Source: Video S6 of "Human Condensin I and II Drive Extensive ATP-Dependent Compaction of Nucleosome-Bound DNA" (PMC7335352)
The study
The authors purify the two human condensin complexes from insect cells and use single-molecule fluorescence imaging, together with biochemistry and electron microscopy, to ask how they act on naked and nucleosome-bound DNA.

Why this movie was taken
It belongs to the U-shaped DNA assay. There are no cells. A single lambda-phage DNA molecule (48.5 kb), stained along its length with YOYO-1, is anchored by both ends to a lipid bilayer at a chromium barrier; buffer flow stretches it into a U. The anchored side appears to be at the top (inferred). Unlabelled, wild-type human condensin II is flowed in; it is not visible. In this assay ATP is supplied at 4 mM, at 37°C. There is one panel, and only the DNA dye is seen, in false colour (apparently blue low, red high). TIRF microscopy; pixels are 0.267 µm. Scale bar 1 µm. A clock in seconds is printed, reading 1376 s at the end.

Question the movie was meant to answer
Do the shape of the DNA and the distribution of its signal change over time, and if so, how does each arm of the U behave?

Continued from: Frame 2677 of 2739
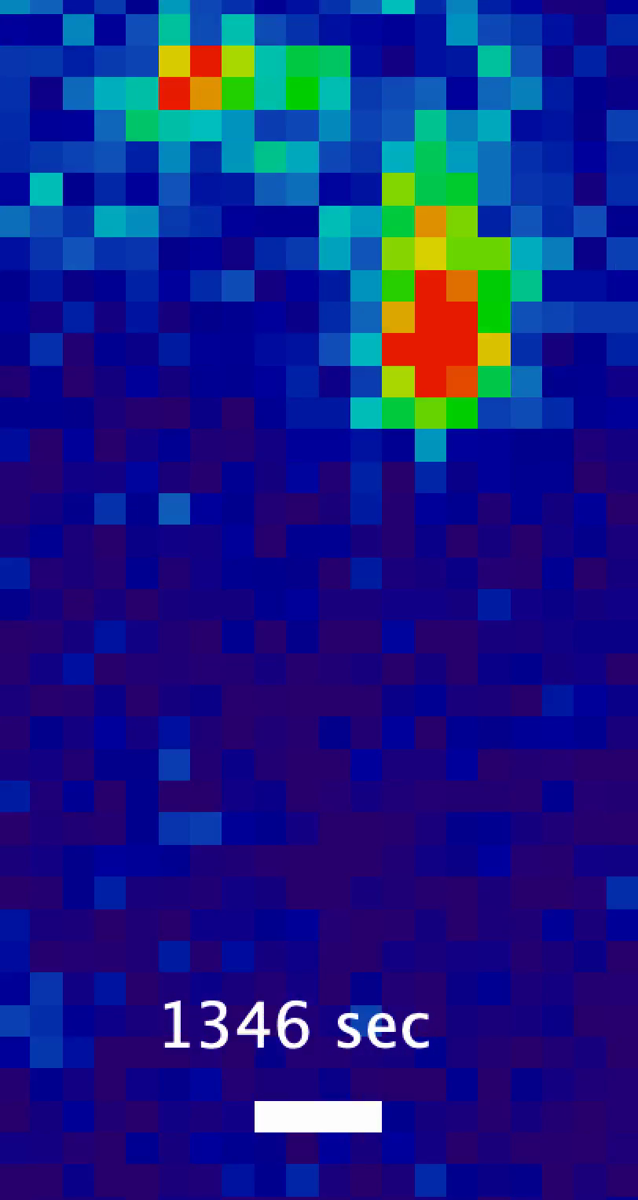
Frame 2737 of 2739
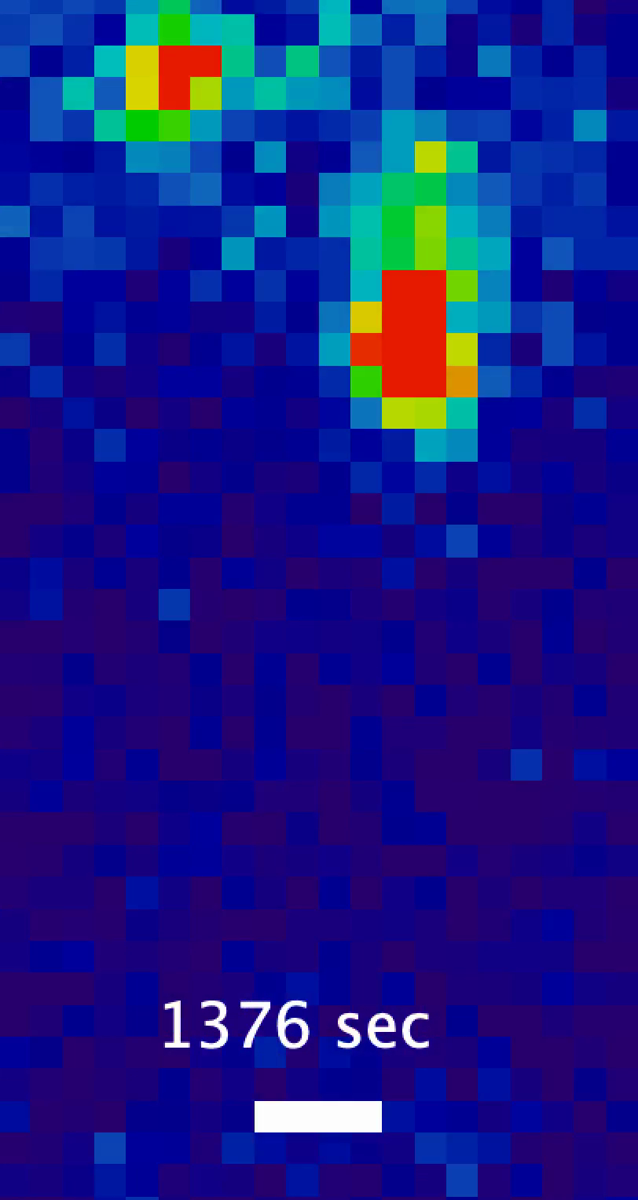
Condensin II still appears to hold the DNA in a short, dense bundle, and the recording ends with no visible reeling. Over the last 30 s the core remains roughly 1 µm long and its tip stays within about 0.3 µm. Thinner DNA, about 1 µm long at the end, still leads upstream toward the right anchor. The core's small sideways movements fit thermal motion and flow, and its clipped signal could hide slow DNA gain. The strand pulled out at 1168 s never reappears and the lost dye does not return, which favours breakage over recoil.

The bright object at the left of the barrier stretches out at 1352 to 1356 s, then rounds up again without linking to the bundle. It arrived only at about 1040 s, so it is not a remnant anchor of the left arm.

Overall, the extended U became a single stem, lost its left arm within seconds at about 316 to 320 s, and then stayed compacted on the right-hand connection through abrupt gatherings and reversals rather than smooth shortening. That fits DNA looping or bridging by condensin II. The loss of one arm and survival of the other is compatible with one-sided action, but there is no no-protein control here, and release or breakage of the left end would look much the same.

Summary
Condensin II is an SMC ATPase that grips DNA and, in other single-molecule work, can reel it into loops from one or both sides (PMC7295573). Here it is invisible, so YOYO-1 on one doubly tethered lambda DNA reports its probable action. The DNA began as a two-armed U reaching about 5 µm and stayed extended until about 200 s. It gathered toward its bend within about 6 s, by 206 s, and after 230 s lengthened as a single stem joined to two short arms, probably a loop or bridged arms pulled straight by flow. Between 316 and 320 s the stem swung 0.7 µm onto the right arm's line and the left arm vanished for good. A separate cluster first appeared at 302 s, downstream of the stem and apart from it, and was probably a fragment. After an abrupt retraction at 440 to 454 s, the DNA formed a dense rod by 476 s that lasted about 690 s, shortening and re-extending; at about 880 s its upstream half thinned and the dense DNA collected downstream. At 1168 s a strand shot downstream and was lost with about a quarter of the dye, leaving a bundle mostly 1 to 1.3 µm long until 1376 s. Condensin II probably held looped or bridged DNA, but breakage probably caused the late shortening.

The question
Yes, both change. Two arms with spread signal (frame 1) become a stem with two short arms (238 to 316 s), a stem on the right only (from 320 s), a dense rod (604 s), a downstream core with a thin upstream segment (888 s) and a short bundle (1376 s). The arms behave differently: the right-side connection remains visible to the end, whereas the left arm falls to background at 316 to 320 s and is not convincingly seen again. The dye patch at the left of the barrier lies about 0.8 µm outside the former left arm and was there from the start, and the brighter object there arrived only at about 1040 s, so neither shows a surviving left arm. The rod's tip lies only about 0.5 µm closer to the anchors than the original bend at 604 s; the final bundle's lies about 2 µm closer, and drift does not explain it. The description supplied with the movies lists Video S6 as asymmetric (one-sided). The loss of one arm fits that, but no arm is seen shortening progressively, so the frames alone cannot separate one-sided reeling from release or breakage of the left end.

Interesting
1. DNA gathers in abrupt steps, then its compact state outlasts many reversals. Condensin II may hold DNA more stably than it reels it here, perhaps by bridging. Moderate confidence in the pattern, low in the mechanism. Test with no-protein, no-ATP and ATPase-mutant controls, and labelled condensin II.

2. The left arm disappears within one or two images and the stem moves to the right arm's line. One-sided take-up, left-end release or dye-induced breakage could each do this. A molecule held at one end could stretch much farther, so staying compact suggests that bridging persisted, unless DNA was lost with the arm. High confidence in the event, low in its cause. Test with end-labelled DNA, lower illumination, and removal of protein by high salt to see whether the DNA returns as a U or as a single strand.

3. The downstream cluster stayed for minutes without being swept away, yet slid about 1.3 µm sideways between 320 and 690 s while the barrier patch stayed still. That fits a piece held in the fluid bilayer or on an unseen tether better than one stuck to the glass. Low confidence. Test by reversing flow, staining with a second dye and imaging condensin II.

